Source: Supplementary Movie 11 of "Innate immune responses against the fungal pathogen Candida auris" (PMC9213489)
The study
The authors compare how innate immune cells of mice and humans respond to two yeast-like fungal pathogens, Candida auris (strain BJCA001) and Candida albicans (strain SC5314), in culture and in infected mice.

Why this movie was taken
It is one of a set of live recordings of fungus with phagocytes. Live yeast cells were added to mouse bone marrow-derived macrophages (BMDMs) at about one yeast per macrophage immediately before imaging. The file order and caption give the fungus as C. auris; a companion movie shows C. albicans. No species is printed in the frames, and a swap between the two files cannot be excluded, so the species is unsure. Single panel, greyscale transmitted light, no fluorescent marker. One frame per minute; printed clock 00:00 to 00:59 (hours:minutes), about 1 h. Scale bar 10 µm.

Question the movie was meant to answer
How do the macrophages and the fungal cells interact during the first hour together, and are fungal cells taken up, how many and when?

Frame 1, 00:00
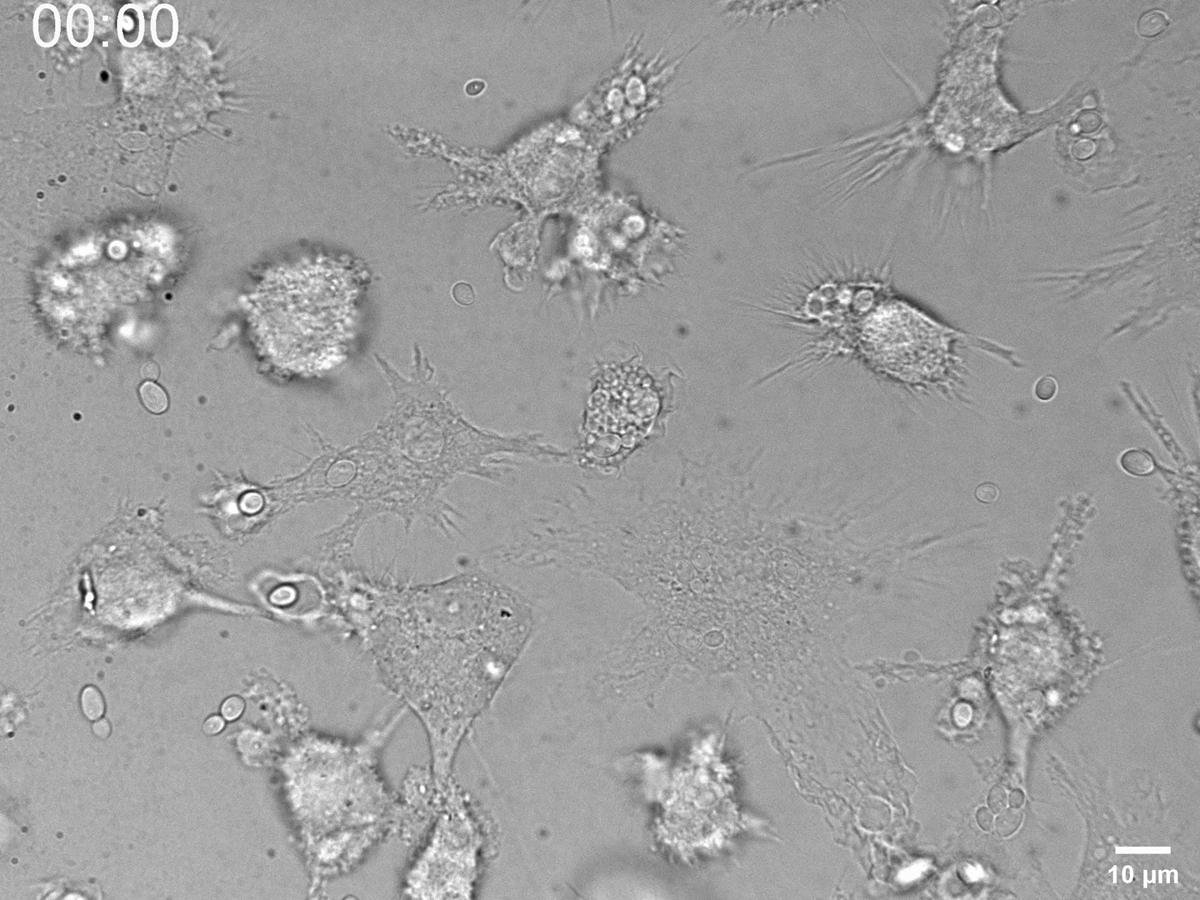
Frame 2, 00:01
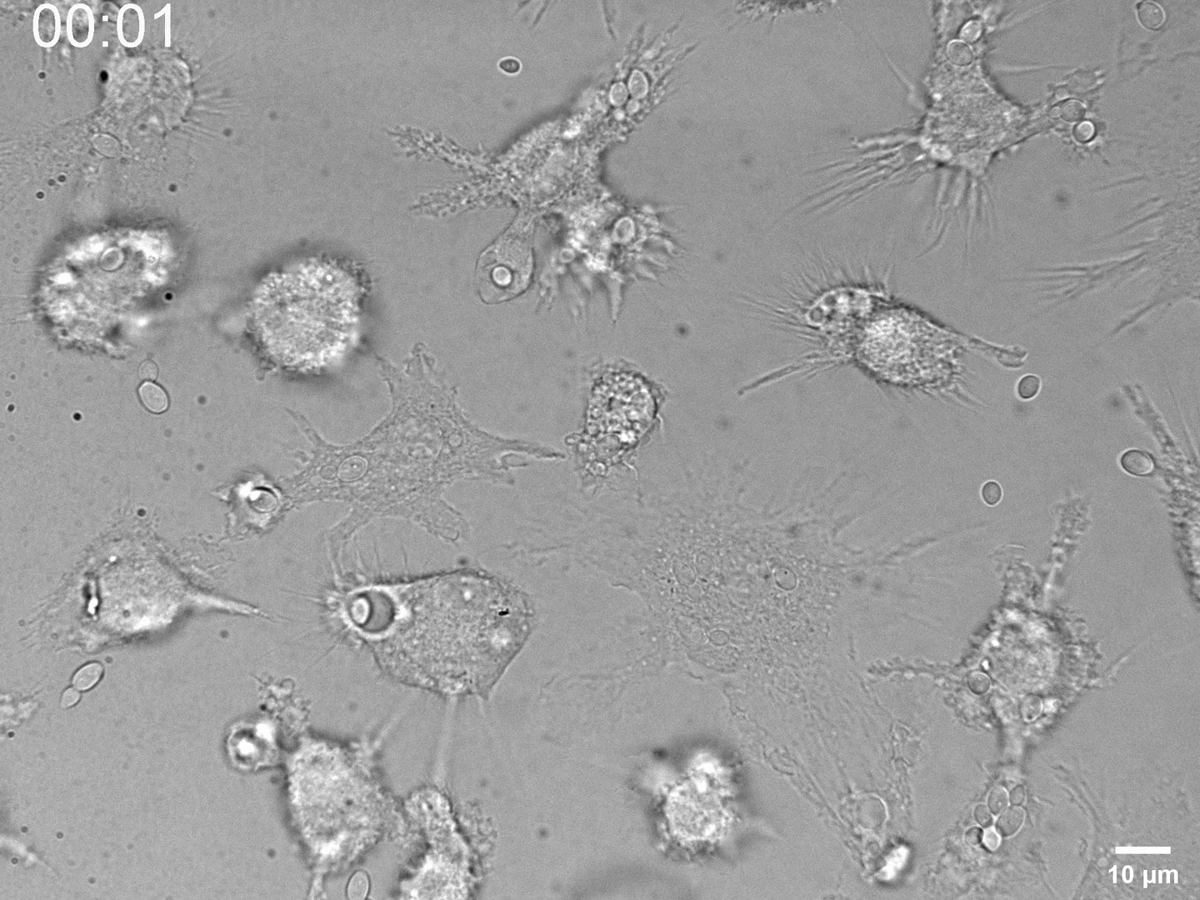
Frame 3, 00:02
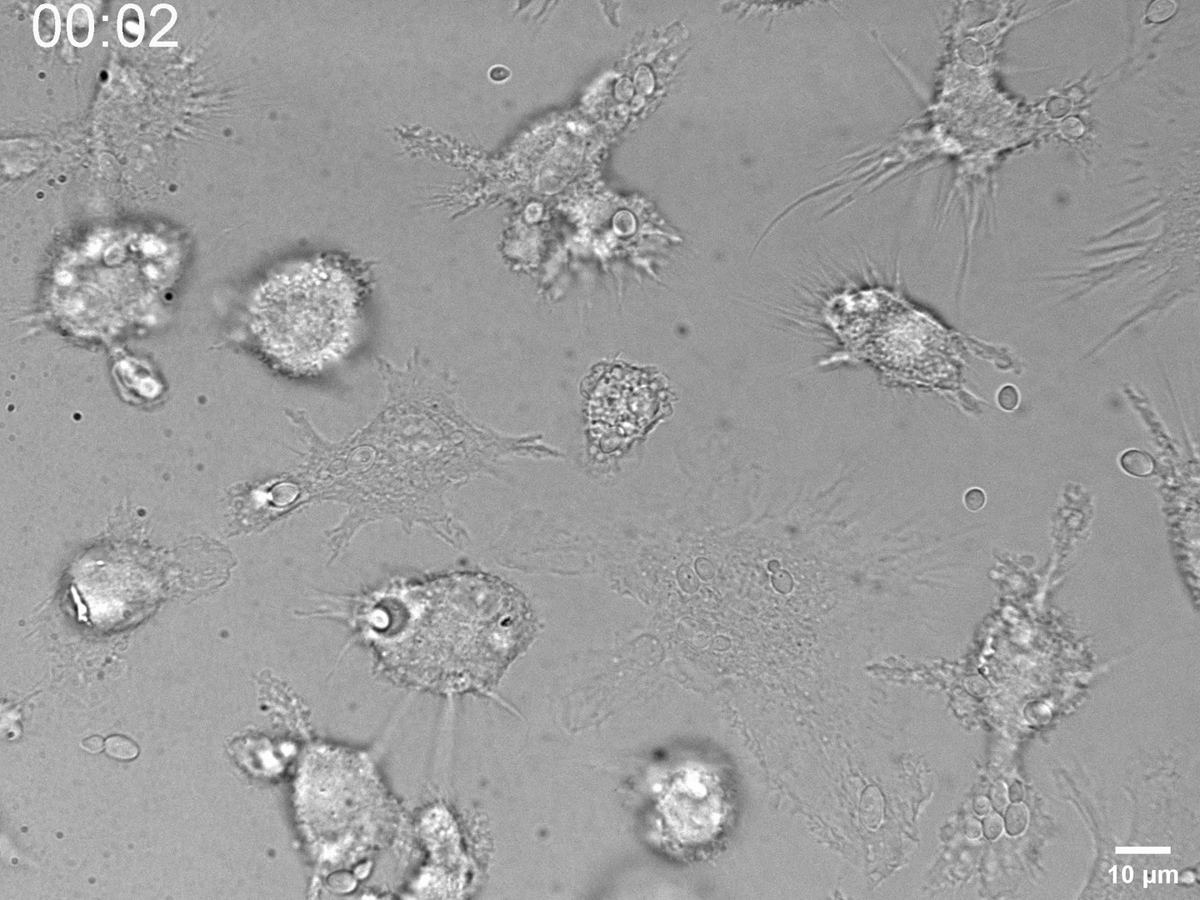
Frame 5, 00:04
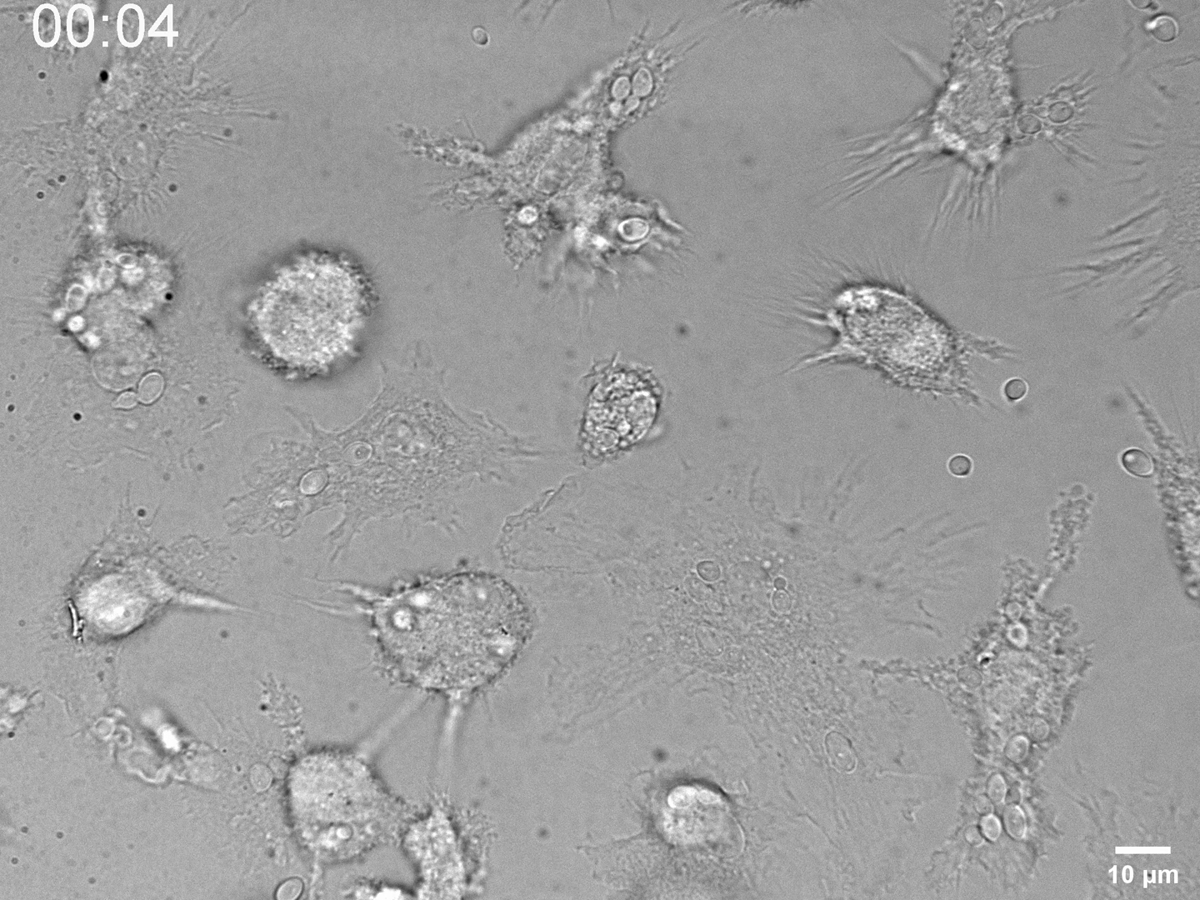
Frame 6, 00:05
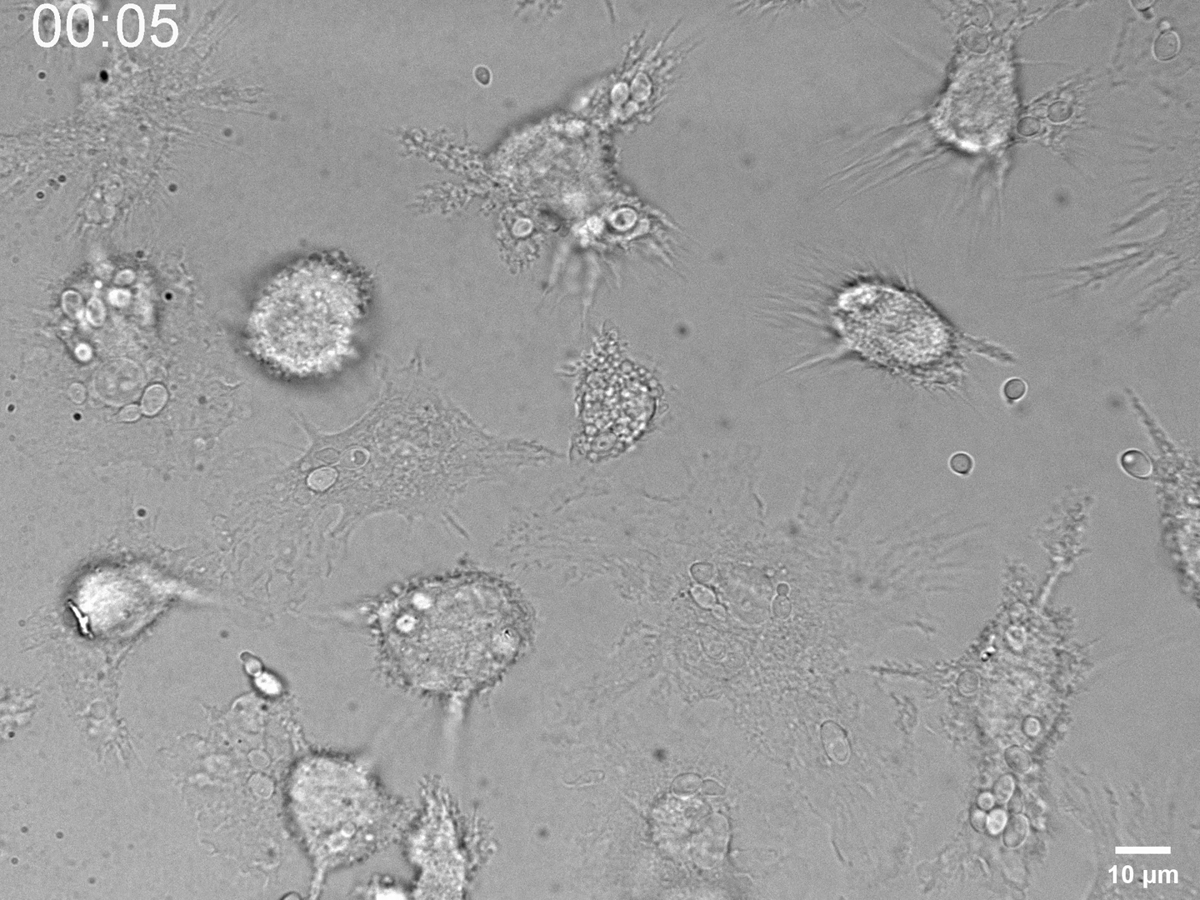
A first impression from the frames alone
Fungal behaviour conflicts with the listed species. Frames: narrow, parallel-sided projections appear on free yeasts and on captured ones and lengthen steadily. Knowledge: this is typical of C. albicans, whereas a tested C. auris strain stayed unfilamented under hypha-inducing conditions (PMC7067593). The earlier notes record that the companion file labelled C. albicans only buds. Inference: a swap of the macrophage files is the simplest reading. If the label is right, rapid filamentation of C. auris near macrophages would be the more surprising result.

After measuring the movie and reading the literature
Fungus movies carry swapped species labels
The movie labelled Candida auris shows yeasts growing germ tubes because it is almost certainly the Candida albicans recording: the paper's own Figure 2 prints this field under the C. albicans strain name and the companion field under the C. auris name.

What could not be tested comes first. No metadata or genotype is available, and figure matches were made by eye because the figures could not be loaded for registration. One expected match failed: Movie 15's field was not recognised in Fig. 2i in 16 frames.

The observation is real. Both settled free yeasts that stay in view are round at the start, show a stub by clock 00:06 and then extend a narrow, parallel-sided tube (2 of 2). Their overall length grows by 0.27 and 0.36 um per frame, the second measurement being noisier. Some yeasts inside or on macrophages also filament. Not everything does: an oval body drifting at the top edge shows no tube, and many yeasts in macrophages look round at the end. In the companion movie labelled C. albicans, only budding was seen.

The file-swap reading is supported by the paper's own figures. The description file calls Movie 11 C. auris. Fig. 2f prints the same field, cell for cell, as SC5314, which is C. albicans, and prints the Movie 12 field as BJCA001, which is C. auris. The reversal extends to human macrophage Movies 13 and 14 and mouse neutrophil Movie 16. In total, morphology opposes the label in 6 of 6 movies examined, and a figure panel opposes it in 5 of 6. Movies 17, 18 and 1-10 were not tested. That the files rather than the figures are wrong is an inference from known biology: typical BJCA001 yeast stayed yeast at 37 C, and its filaments followed mouse passage and days at 25 C. How the swap arose is unknown.

The published comparison is not overturned, because the figures carry the sensible labels; whether the counts did cannot be checked here.

Relabelling raises one modest question. The authors state that C. albicans is uniformly yeast-form at 15 minutes, supported by a small cluster in Supplementary Fig. 4e. In this movie both free yeasts already have tubes at 00:13-00:15. The count is two, and the clock is itself in doubt: the Fig. 2f panel marked 30 min holds a bright spot prominent only at 00:13-00:14. The neutrophil and SC5314 human macrophage panels, however, agree with their clocks, so wrong frame choice is as likely as a wrong interval.

Verdict: a labelling error, useful to anyone reusing the movies, and not new biology.

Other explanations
1. Label right, BJCA001 germinates within minutes near macrophages: about 1%. For: BJCA001 can filament. Against: Fig. 2f; typical BJCA001 yeasts stayed yeast at 25 and 37 C and heat favours return to yeast; another C. auris study found only pseudohyphae, after genotoxic stress.
2. A filamentation-competent C. auris stock was used: under 1%; same evidence against, and it leaves the budding 'C. albicans' files unexplained.
3. Figure rows wrong, file labels right: about 1%. It would need SC5314 only to bud with three phagocyte types; reviewer and authors state that SC5314 forms hyphae with host cells.
4. My field matches are mistaken: low, since several cells agree per panel, but they are by eye on small panels.
5. Tubes are macrophage protrusions, drift or focus: rejected for the two free yeasts.

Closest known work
Nearest opened paper: PMC9213489 itself, whose figures carry the correct assignment; what is left as new is only that Movies 11-16 contradict it. PMC6258701 (opened, passages): BJCA001 filaments after mouse passage and days at 25 C; differs in trigger and timescale. PMC7067593 (opened, passages): C. auris pseudohyphae after genotoxic stress, not parallel-sided, strain-specific; another strain. PMC3305454, PMC3430864, PMC3430961, PMC4324242 (abstracts in search only): live imaging of C. albicans with macrophages, several describing hyphae; same kind of behaviour.

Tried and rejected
Repeated or spliced frames, drift, focus: not the cause. Computed figure registration: impossible. Two epithelial movie folders: refused. Yeast B lengths at frames 33 and 35 discarded: a macrophage sheet moved the cell out of the box. Searched 12 further frames of Movie 15 for the Fig. 2i SC5314 field: not found. A true 2-min interval as the cause of the Fig. 2f timing: undecided; wrong frame selection would look the same, and Methods and printed clock say 1 min.

